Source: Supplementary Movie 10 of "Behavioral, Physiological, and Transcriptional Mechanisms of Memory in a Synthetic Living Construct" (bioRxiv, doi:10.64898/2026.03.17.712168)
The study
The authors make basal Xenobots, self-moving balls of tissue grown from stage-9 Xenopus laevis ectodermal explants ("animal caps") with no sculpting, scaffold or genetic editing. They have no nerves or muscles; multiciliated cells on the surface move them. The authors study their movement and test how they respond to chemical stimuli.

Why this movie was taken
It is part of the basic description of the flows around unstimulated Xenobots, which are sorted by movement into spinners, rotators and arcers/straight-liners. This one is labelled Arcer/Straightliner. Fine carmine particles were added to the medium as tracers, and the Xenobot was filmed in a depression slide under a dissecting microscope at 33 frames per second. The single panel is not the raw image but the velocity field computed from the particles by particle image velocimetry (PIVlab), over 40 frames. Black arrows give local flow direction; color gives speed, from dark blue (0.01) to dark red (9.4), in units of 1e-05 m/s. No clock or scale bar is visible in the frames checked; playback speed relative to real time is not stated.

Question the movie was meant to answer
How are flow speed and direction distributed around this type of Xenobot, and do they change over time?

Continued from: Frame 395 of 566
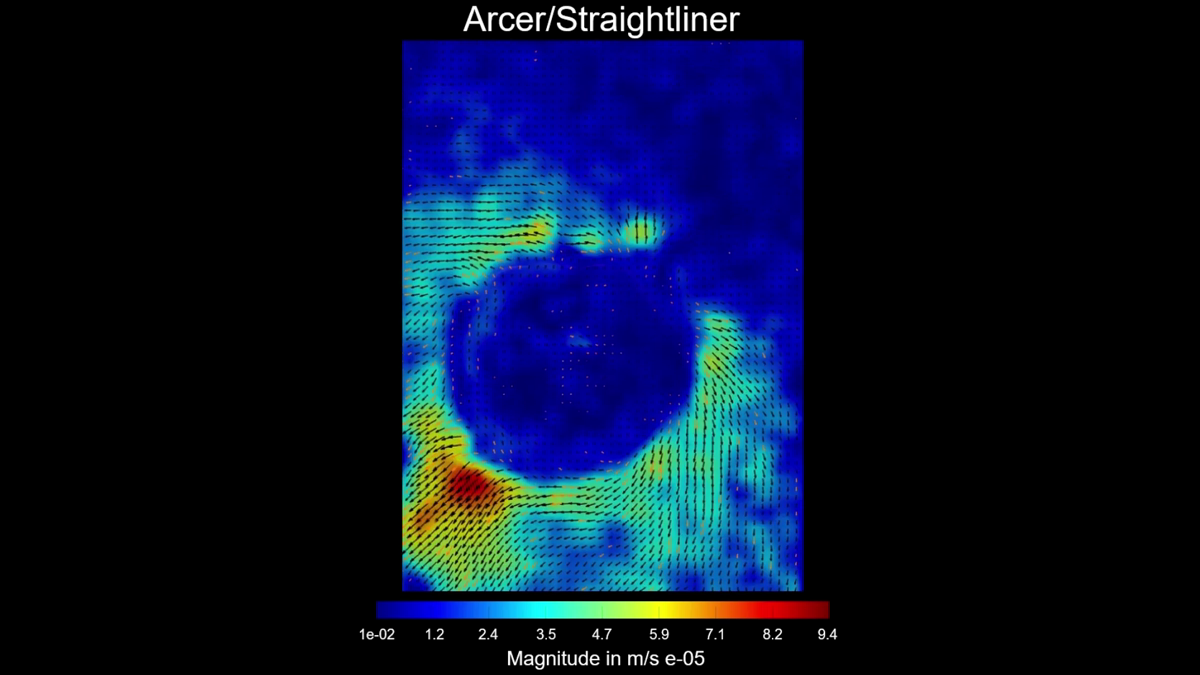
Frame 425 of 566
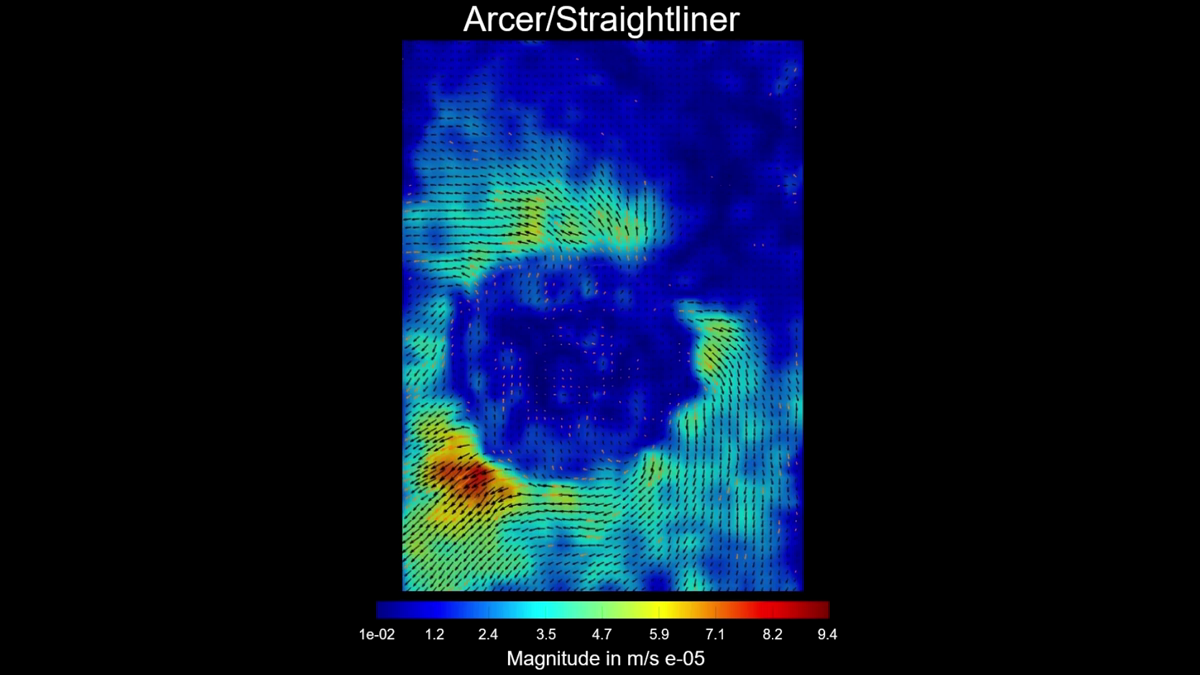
The Xenobot widens its outflow above 9 × 10⁻⁵ m/s as the start of one flank weakens to about 2–3, then the outflow shrinks toward 8–9 as that start recovers to 5–6. The same pairing occurred once before, but across the fields so far the outflow and that start show no consistent inverse relation, so two cases could be chance or uneven tracer sampling. On the opposite flank, the outward-pushing source broadens first; the recurring gap then closes into a merged stream, so flow can bridge the probable boundary between patches.

The body interior is almost still during the outflow surge. In the last field, motion of about 1–2 appears in patches across it, not just in the marginal band. Many arrows there run the same way as the marginal band, away from the exit side, and the speed is about what forward travel of the whole body would give. The still sector also reads slightly faster than usual, about 0.6 instead of 0.3–0.4, so noise or a small camera shift may contribute; the patchiness fits smooth tissue being tracked only in places.

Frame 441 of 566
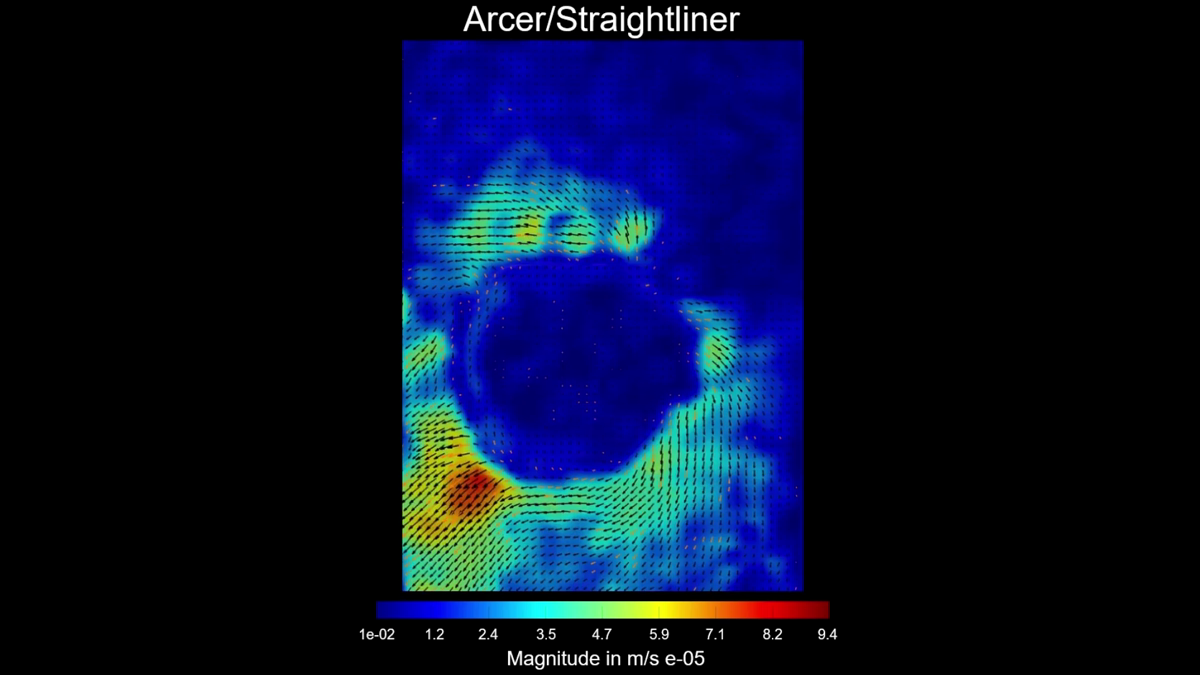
The Xenobot keeps pumping close to its surface, but the moving water around it contracts in one step. The flank with the recurring gap separates again into three sources at about 5–6 × 10⁻⁵ m/s, in nearly the same places as before, which strengthens the case for distinct ciliated patches. The opposite flank's start shrinks to a small spot near 5, while its later stretch joins into a stream of about 4–5 beside the epithelium. The outflow still peaks near 9, which allows for local drive by cells near the exit.

The body interior falls almost silent, leaving only a faint marginal band. This does not mean the body has stopped: in the brightfield recording it keeps travelling, and its smooth centre is easily missed by tracking. Stopping alone should not shrink the surrounding flow either, because a body held still under the same ciliary drive would disturb water farther away. Reduced total drive is possible, but greater tracking noise in the previous field, when even the still sector read faster, is likelier.

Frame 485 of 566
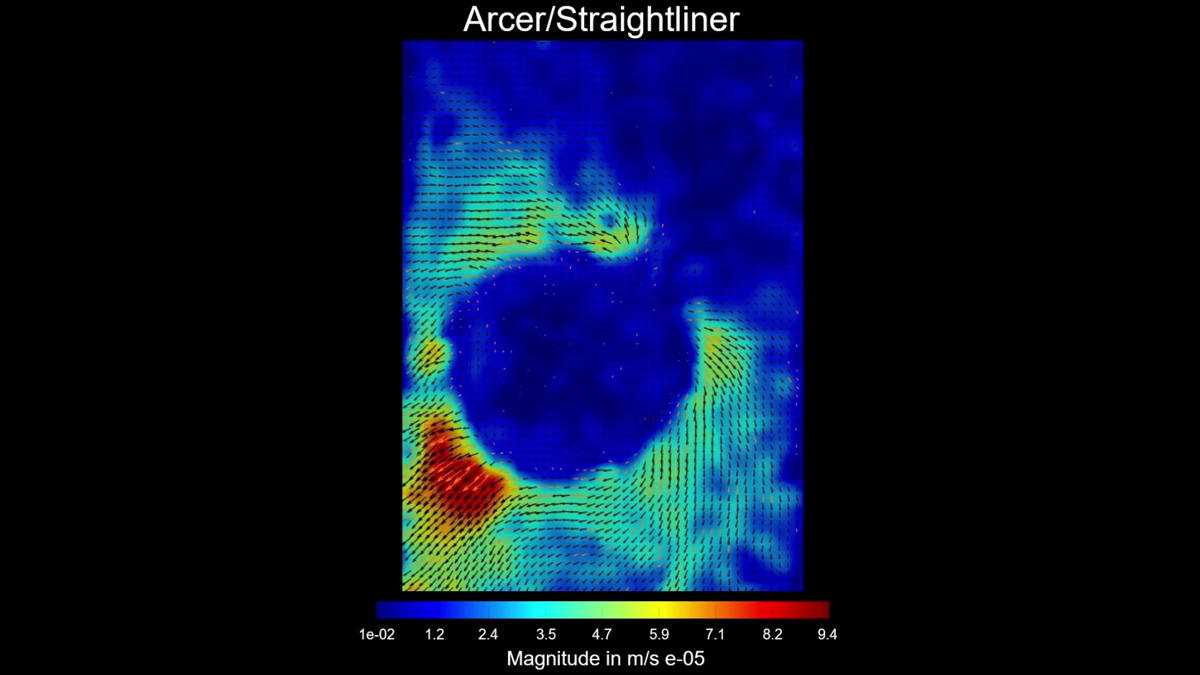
The Xenobot raises its drive at several separate surface sites together and makes its largest outflow so far. Over the first two new fields, the three sources on the gap-bearing flank merge into a weaker stream of about 4–5 × 10⁻⁵ m/s, while the outflow breaks up and shifts around 8–9. In the last field, the outflow spreads above 9 along the epithelium, the opposite start broadens near 5–6, and the source by the still sector strengthens near 6 against the body. Exit and upstream flow therefore can rise together. Flow between the sources and the exit stays slower, near 4–5, which is the better hint that cells near the exit add force locally.

The source by the still sector now sends water both outward and along the flank around a small slow spot. The arrows diverge rather than circle, so this is probably not a vortex, and out-of-plane supply may feed it. Many differently marked arrows in the outflow core are probably interpolated, making its peak less certain. The interior stays mostly quiet.

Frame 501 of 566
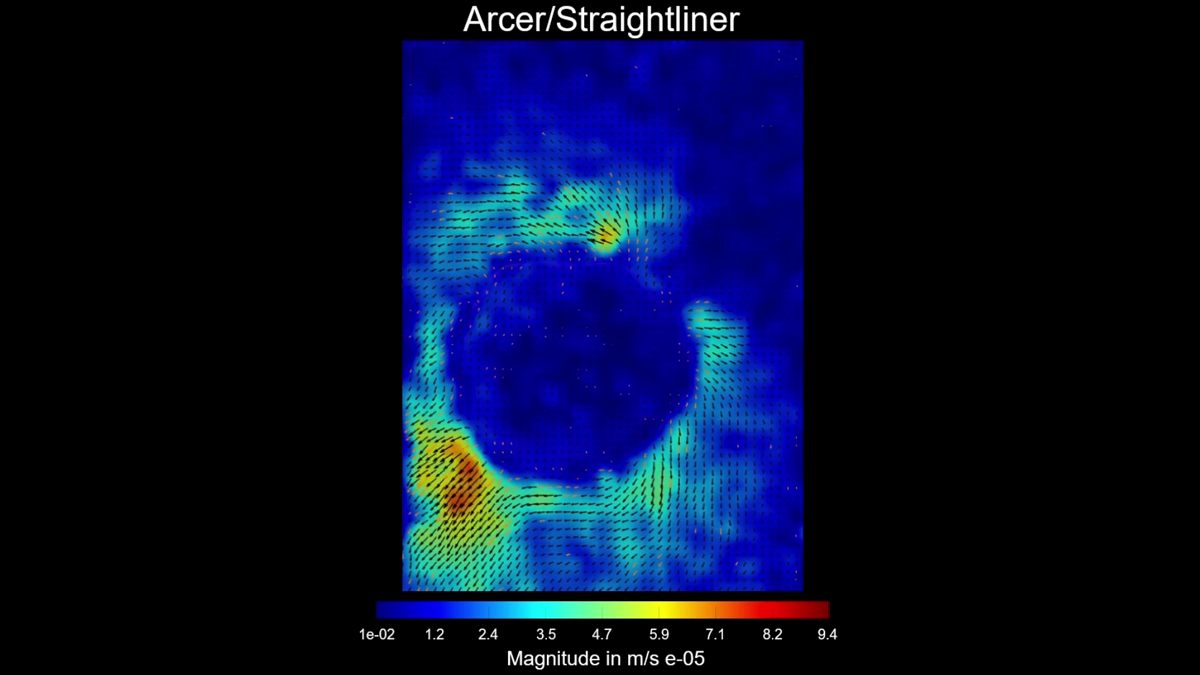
The Xenobot loses drive at most of its surface sites in one step, reversing the joint rise just before. The outflow shrinks to a narrow core near 7–8 × 10⁻⁵ m/s, the last source before it on the gap-bearing flank falls from about 6 to 3.5, and the opposite start drops from about 5–6 to 3.5. No nerves link distant ciliated cells, and cilia even within one Xenopus multiciliated cell are spread through the beat cycle (PMC7616087), so a shared rise and fall is more likely chance sampling or a common measurement change such as frame timing than coordinated beating. Timing alone cannot explain it, because the source by the still sector holds near 6.

That source tightens to a point beside the epithelium and fans water outward, with slower flow now extending over the edge of the still sector. At the opposite start, water leaves more directly outward instead of slanting along the flank. Planar-polarised cilia are unlikely to reorient so fast; weaker pull from downstream patches is a likelier cause.

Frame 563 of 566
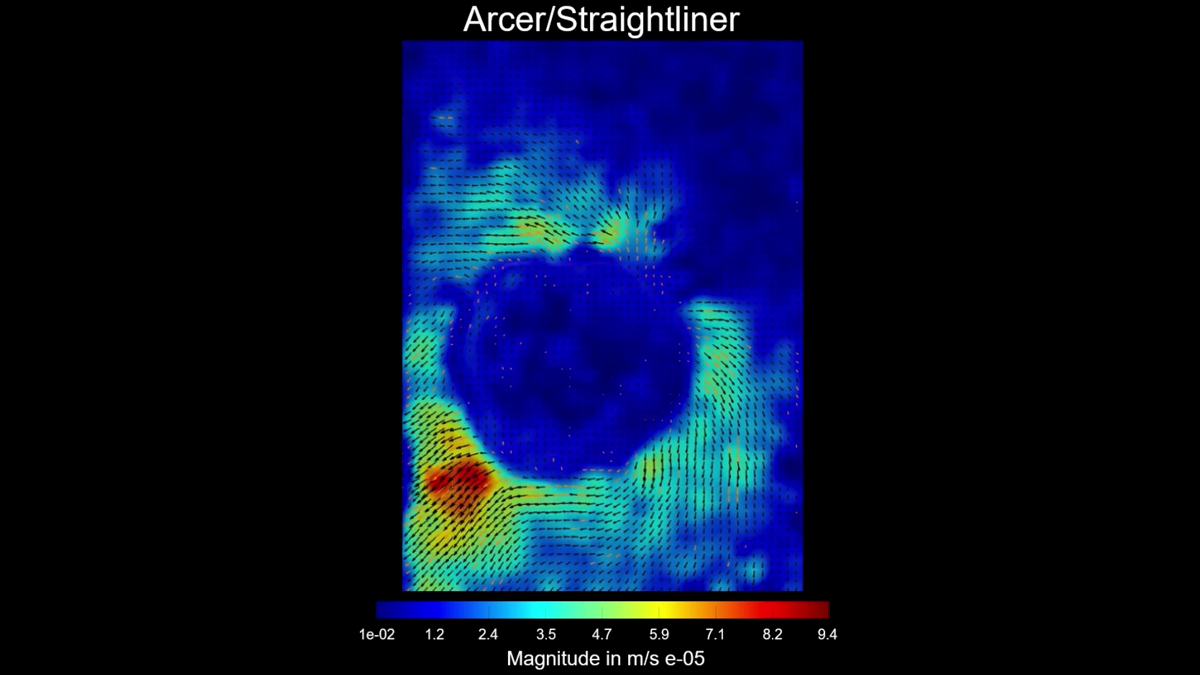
The Xenobot recovers its pumping within one or two fields, so the widespread loss I noted last was another brief fluctuation, not ciliated cells shutting down. The outflow core returns above 9 × 10⁻⁵ m/s, then fast flow spreads away from the body before the core contracts beside the epithelium and ends broader. The gap-bearing flank merges into one stream, then splits again into two sources near 5–6 across the familiar slow gap, consistent with separate ciliated patches. The opposite flank lags, joining into a 4–5 stream only at the end.

Motion inside the outline is clearest while fast flow spreads outward, then fades. Over the whole movie the band still tends to be stronger when outflow is weaker, but its steady place and direction mark it as rim tissue on a moving body.

Across about forty fields, probably about 1.2 seconds, the quiet sector and exit stay put while local speeds vary. That fits drive set by tissue layout, with tracer sampling probably adding much of the variation. The still outline itself shifts by about 4% of its diameter toward the gap-bearing flank, away from the stream that rounds the opposite side, so slow travel is visible here.

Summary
Multiciliated cells on the Xenobot's surface probably act as separate patches of pump. Water runs along both flanks from a quiet sector and joins an outflow opposite. This layout lasts all the fields, about 1.2 seconds if they are consecutive camera frames. The outflow peaks at about 7 to above 9 × 10⁻⁵ m/s; flank sources mostly reach 4–6, briefly 6–7.

Fluctuation dominates. One flank weakens at frame 95 (about 0.2 s) and recovers at its start by frame 111. The other forms a continuous stream at frame 261 (0.55 s). The gap-bearing flank splits into three sources near frames 395 and 441 (0.8–0.9 s). Several sites rise together at frame 485 (1.0 s), fall at 501, and recover by 563. The only drifts are small: the stream rounding the body toward the exit slows from about 5.1 to 4.6.

The Xenobot also moves. Between frames 1 and 563 its outline shifts by about 4% of its diameter, toward the gap-bearing flank. A band of motion just inside the margin, about 1.5–2 × 10⁻⁵ m/s on average, is probably its rim tissue.

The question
The movie answers clearly for spatial distribution and partly for change over time. Flow is strongly polarised: a quiet sector, two flank streams circling the body in opposite senses, and one dominant outflow, seen in frames 1, 95, 261, 441 and 563. Opposed streams should partly cancel each other's torque, which fits an arcer or straight-liner. Direction stays stable at large scale, with local turning near the flank starts (485, 501).

Local speeds change from field to field (65–111, 337, 485–563), with almost no carry-over from one field to the next. Tracer sampling is a likely cause, since cilia within one Xenopus multiciliated cell are not in phase (PMC7616087). One plane, one Xenobot and about a second cannot show longer-term change. The brightfield recording of the same Xenobot (Supplementary Movie 9) does show the path: it travels just under half a diameter while turning about 37°, and its heading curves the same way, so it is an arcer.

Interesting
The gap-bearing flank repeatedly splits into sources at nearly the same places (395, 441, 563). These may be clusters of aligned multiciliated cells. I am moderately sure; staining acetylated tubulin and basal-body polarity in the same Xenobot, then matching it to time-averaged flow, would test this.

The source beside the quiet sector pushes water outward with little visible inflow (395, 441, 501). Water may arrive from above or below, or cilia there may point differently from their neighbours. I am moderately sure of the outward flow, not its cause; three-dimensional particle tracking would test this.

The marginal band is fast on the outflow side, slow on the opposite side, and runs against the water next to it. Travel plus slow turning, taken from the brightfield recording, predicts this pattern, and the spinner's flow map (Supplementary Movie 6) shows a similar ring of motion inside its outline. I am fairly sure it is tissue. The turning is opposite in sense to the water on the gap-bearing flank, so that flank probably wins the torque balance although the outflow is the fastest stream. Why the band fades when the outflow is strongest (frame 290) is unexplained; tracking surface pigment, and imaging a tethered Xenobot, would separate pumping from travel.

